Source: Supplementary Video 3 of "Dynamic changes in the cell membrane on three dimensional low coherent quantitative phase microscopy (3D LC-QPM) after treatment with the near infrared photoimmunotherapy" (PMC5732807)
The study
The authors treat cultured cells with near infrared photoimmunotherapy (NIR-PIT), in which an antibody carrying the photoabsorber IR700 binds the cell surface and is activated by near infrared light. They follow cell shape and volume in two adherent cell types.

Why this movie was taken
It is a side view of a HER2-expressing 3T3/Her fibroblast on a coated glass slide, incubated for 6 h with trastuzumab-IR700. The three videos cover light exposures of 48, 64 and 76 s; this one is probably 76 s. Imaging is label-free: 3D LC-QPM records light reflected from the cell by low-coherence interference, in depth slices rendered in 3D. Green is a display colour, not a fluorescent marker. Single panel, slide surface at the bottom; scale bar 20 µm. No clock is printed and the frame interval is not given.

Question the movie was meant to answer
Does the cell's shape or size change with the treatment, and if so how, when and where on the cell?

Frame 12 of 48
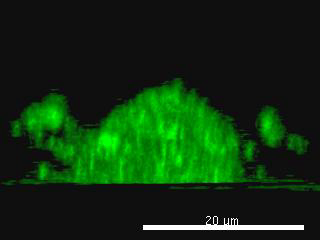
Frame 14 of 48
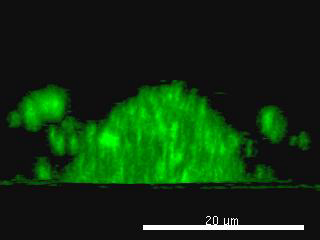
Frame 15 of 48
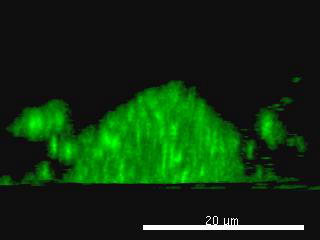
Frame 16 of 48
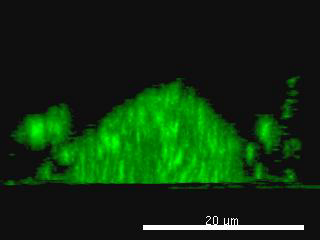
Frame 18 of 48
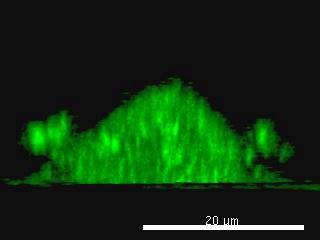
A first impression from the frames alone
Several parts of the cell change within about one to three frame steps, while the dome keeps its height. Between frames 14 and 15, the larger bleb switches from rising to sinking by about 1.5 µm and the opposite knob starts to sink, then falls further by frame 16. Over frames 14-17, the compact bright body in one shoulder becomes a pair. Blebs on opposite sides of the cell reversing together suggests a shared trigger, such as a sudden membrane breach, opening of the bleb necks or loss of a cell-wide osmotic drive, more than two independent local retractions. A depth-registration jump would be expected to shift the dome too, and its apex stays near 13 µm. If this is a breach, it comes after the lobes formed. The match in timing is seen; the common cause is inference from one cell.

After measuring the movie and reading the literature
Bulges on both sides rise, then sink together
In one of three light-treated cells, outgrowths on both sides stopped rising and began to sink within the same roughly 26-second step, as the main body also shrank by about one percent; the other two cells did not do this and the cause is untested.

What cannot be settled comes first. The proposed cause, a membrane breach, needs a permeability signal, and these label-free movies have none. The common trigger needs repeats at this light dose, and there is one cell. The shared abrupt reversal is seen in 1 of 3 cells and was absent in the 2 others opened.

A fibroblast killed by a light-activated antibody swells and raises lobes on both sides. In this cell the left lobe rises until frame 14, then drops 1.7-2.1 µm in one step; the right knob drops 0.25-0.75 µm in that step and 0.50-0.87 µm in the next. Registration, an independent method, changes sign at the same step on both sides, while the dome and slide move at most 0.3 px. Figure 1C times imply 25.8 s per frame. The claimed split of a bright shoulder body is not a new event: it was already double at frames 10-12.

I added the missing test of the main body. Its core area, lobes excluded, grows through frame 14 and falls about 1% at frame 15 in 6 of 6 settings. A third region thus changes at the same step. The drop is small and later regained, which speaks against a lasting collapse.

Chance remains a real rival: two sides turning at random within 5-10 steps share a step with probability 0.1-0.2. In the probable 64 s cell the left lobe peaks at frames 15-16 and the right at 12, so sides can turn separately. In the probable 48 s cell lobes rise and stay high, though near the top of the imaged volume. The two sides here also relax at different rates.

A cell-wide drop in swelling pressure is the best explanation, about 55%, by inference. Against a breach, lobes stay bright and persist, and the authors say this cell had burst before the lobes rose and call them flying fragments. If a breach happened at frames 14-15 it would be a later one. Sinking back against the cell suggests, but does not show, that the lobes stayed tethered.

I opened Figures 1-3 and the supplement. The paper shows the lobes high at 129 s and low at 593.4 s without describing the switch. The nearest earlier work, PMC5354669, reports swelling, then leak and rupture under the same treatment. What is left as new is the shared timing, in one cell. Dye entry and lobe height followed together in many cells would decide the cause.

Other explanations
(1) Separate local turnovers that happen to coincide, about 30%. For: if each side turns at random among 5-10 steps, the chance of the same step is 0.1-0.2 and of within one step 0.28-0.52; both lobes were already slowing; in the 64 s cell the sides turn 3-4 frames apart; relaxation rates differ. Against: the left reversal is abrupt and the dome core drops at the same step.
(2) Outside disturbance such as flow or a passing object, about 10%. For: trails of a moving object at upper right in frames 15-17. Against: similar objects at frames 2, 40 and 47-48 cause no lobe step; sideways shifts at 14->15 are at most 0.5 px.
(3) Depth jump, display change or dropped frames, under 5%. Dome and slide shift at most 0.3 px, total signal 2.33 to 2.30 million. A gap could sharpen the step but not reverse direction; the raw time stamps cannot be checked.
(4) Active actomyosin bleb retraction, low but not excluded. Ordinary retraction takes 1-2 min (PMC4632591), a similar time scale; here it is incomplete, in a lethally treated cell.

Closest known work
Nearest: PMC5354669 (opened, passages): same treatment, HER2-expressing 3T3 cells and microscope; water influx and swelling, blebs while calcein is retained, then rupture with GFP loss. Left as new: only the shared, abrupt reversal of lobes on opposite sides, in 1 of 3 cells; the passages read do not report lobe heights.
PMC5732807 (source, opened): same cell; start and end positions shown, step not described.
PMC10987646 (opened, passages): ferroptotic macrophages lose membrane balloons after NINJ1-dependent rupture; other cells and death, hours not seconds.
PMC4632591 (opened, passages): single bleb retraction in living cells over 1-2 min.
PMC10657445, PMC8293990: search abstracts only, not opened.

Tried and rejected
Depth jump and display change: rejected. Passing particles as trigger: no step at other passages. Shoulder body as a marker: rejected, already double at frames 10-12. My first statement that dome growth stopped at frame 13 is withdrawn: that region included the flanks; the core grows to frame 14 and drops at 15. First automatic tracking in other movies caught slide and cell edge, discarded for kymographs and fixed windows that recover the visible arcs (frames 19 and 21 excluded for streak artefacts). Listing small satellites failed because objects merged.

